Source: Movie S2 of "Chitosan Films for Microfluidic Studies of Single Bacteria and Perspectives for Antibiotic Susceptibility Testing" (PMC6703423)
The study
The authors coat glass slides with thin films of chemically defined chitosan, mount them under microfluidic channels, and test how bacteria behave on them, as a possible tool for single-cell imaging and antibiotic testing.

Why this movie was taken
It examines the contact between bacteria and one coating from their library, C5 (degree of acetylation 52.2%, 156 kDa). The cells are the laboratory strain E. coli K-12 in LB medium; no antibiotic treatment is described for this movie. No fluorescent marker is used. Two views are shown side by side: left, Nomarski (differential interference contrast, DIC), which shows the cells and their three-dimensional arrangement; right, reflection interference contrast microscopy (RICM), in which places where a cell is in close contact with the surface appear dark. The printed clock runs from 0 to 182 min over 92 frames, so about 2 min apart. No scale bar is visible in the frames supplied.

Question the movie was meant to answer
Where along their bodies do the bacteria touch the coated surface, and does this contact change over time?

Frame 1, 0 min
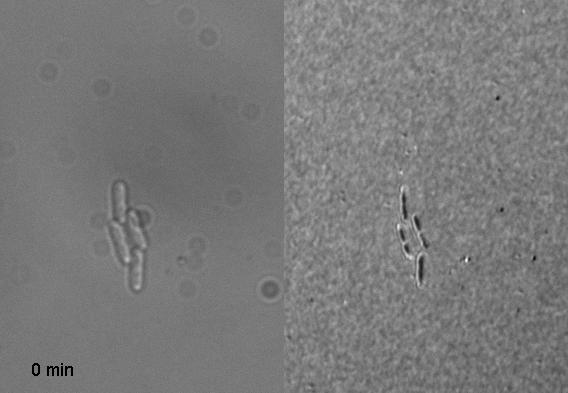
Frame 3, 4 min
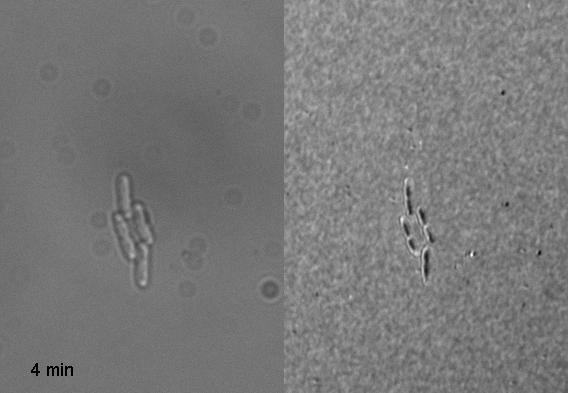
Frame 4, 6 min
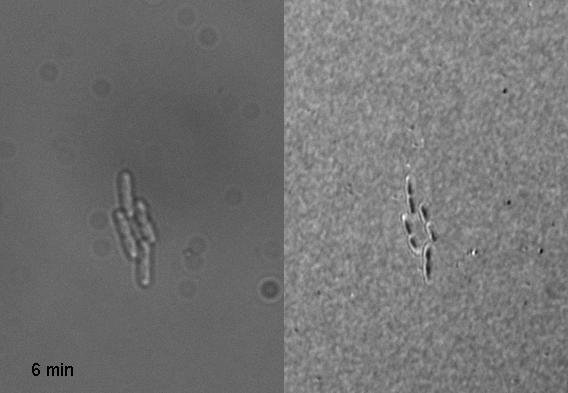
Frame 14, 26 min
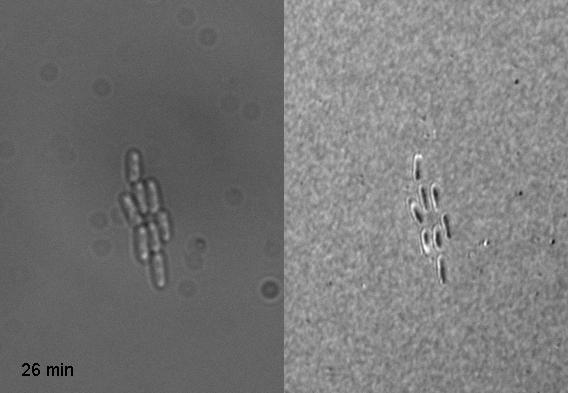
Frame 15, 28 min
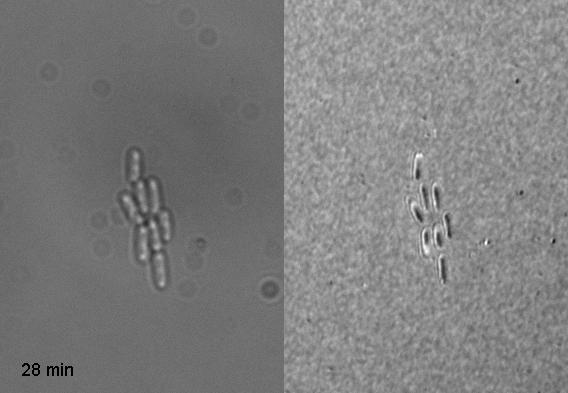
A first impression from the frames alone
Loss of contact at mid-cell precedes a visible cleft, so RICM may report early constriction. Seen: the dark strip breaks at mid-length about 10-14 min before a DIC cleft in two first-round cells, and about 10-12 min before it in the left flank cell; both halves stay dark. Established: constriction is driven by septal wall synthesis guided by FtsZ. Inference: the nanometre sensitivity of RICM detects a shallow furrow, giving a label-free division marker. The 44-46 min set is excluded because cell length and contrast jump there.

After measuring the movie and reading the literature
Mid-cell contact gap appears before the visible division cleft
In two E. coli cells timed cleanly from start to finish, and probably in a third, the underside parts from a chitosan surface at mid-length roughly 10 to 16 minutes before the side-by-side DIC view shows a division cleft; the furrow of an already dividing cell is the likely but untested cause.

What is untested comes first: no division protein, envelope label, division block or in-focus phase contrast was recorded beside RICM, and gaps without division were not counted. The cause is therefore inferred.

A rod-shaped bacterium divides by furrowing inward at its middle. Seen from below by interference, that furrow should break the dark line of contact. The first reader claimed that the break comes 10-14 min before a DIC cleft. In the two founder cells that can be dated cleanly, it does. The upper cell breaks at 6 min and its cleft follows at 16-20 min; the lower breaks at 8 min and its cleft follows at 16-22 min by criterion. Other peaks in their contact strips stay below 2 sd. In the left flank cell the gap is plain by 50 min and the septum appears at 62-66 min, but a filter matched between channels gives no datable RICM onset. Three further cells straddle a break at 44-46 min, when brightness, noise and colony length jump, and give no usable lag. One of them, at the right flank, even had a DIC dip at 38-44 min that vanished on refocus, so DIC focus matters. A seventh already had its gap in frame 1.

The likely meaning is ordinary. In movie S1, sharper phase contrast shows 3 of 3 divisions narrowing for about 9-15 min before the daughters slide apart. The RICM lead is of that size. Cells are probably already constricting when the gap opens, and this DIC is slow to show it. At 546 nm a rise of a few tens of nanometres should be visible (inference). That RICM beats good phase contrast is not shown.

The gap is not a specific label either. Half of the left flank cell later loses contact and the lower-left cell has a wide, off-centre gap that closes again. Lifting or bending may contribute, in line with polar adhesion on another coating and in other work (PMC5856753). 'Both halves stay dark' holds for the founders only.

The paper prints two broken strips in Fig. 2b at 0 min without comment and describes contact along the axis. Label-free onset of constriction is already established by phase contrast (PMC9426451; PMC5603902). What remains new is small: the underside gap, seen by RICM, before this DIC's cleft.

Decisive test: RICM with in-focus phase contrast and FtsZ or FtsN in the same cells, with division blocked as control.

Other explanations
1) Mechanical lifting: an elongating cell held nearer its poles arches at mid-length without a furrow. For: half of the left flank cell turns bright; the lower-left cell has a broad gap 6-10 px off-centre that later closes; the lower daughter of the upper founder whitens transiently at 24 min; pole-only adhesion on coating C8. Against: in the 2 dated founders the gap is 4-7 px wide with dark contact hard up to both sides. About 17% as main cause; likely contributes in second-round cells. 2) Lower adhesiveness of mid-cell envelope before ingrowth: not tested, about 8%. 3) DIC focus makes the lag: for, the right flank cell's DIC dip disappears on refocus, and founders were recorded at the earlier focus; against, the left flank cell's DIC septum is still late (62-66 min) after the refocus although the gap is visible by 50 min. Probably sets part of the size of the lag; compatible with the main explanation. 4) Noise, misregistration or splice: under 5%; gaps reach 7-12 sd and the two founder lags lie wholly before the break.

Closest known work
Nearest: PMC9426451 (opened, passages): a rise of mid-cell phase signal in E. coli time-lapse marks constriction onset, about when FtsN arrives. Same: label-free onset of constriction. Differs: phase contrast, not surface contact. PMC5603902 (opened, passages): constriction width by phase contrast, onset tau_c and T-period. PMC6703423 (opened): same movie, shows but does not report the gaps. PMC5856753 (opened, passages): polar adhesion in E. coli microcolonies; supports the lifting rival; no hit describing contact loss at mid-cell. PMC6992375 (opened): interference reflection of Myxococcus, about 90 nm height changes; no hit on dividing cells or septa. PMC8552488 (not opened, abstract only): AFM and super-resolution of B. subtilis wall. Left as new: only that the underside gap can be seen by RICM at the division site before a DIC cleft.

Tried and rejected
My first count, 7 of 7 cells with RICM first, is withdrawn as too broad: only 2 have both onsets dated cleanly. DIC rim width at mid-cell: 13-14 px falling to 11-12 at 14-20 min, too noisy to date. DIC sampled exactly at the gap: unstable. Septum score of the lower-left cell picked an off-centre gap, and the 'far' control exceeded 'near' in most frames. Matched-filter RICM onset failed the automatic persistence rule in 4 of 6 cells at half-plateau because gaps widen or shift. The upper cell at 0 min and the right flank cell at 38 min already have partial gaps, so true RICM onset there may be earlier. Lags across 44-46 min not used. Nine searches found no RICM study of the bacterial division site; titles and abstracts of open papers only, so weak evidence of absence.

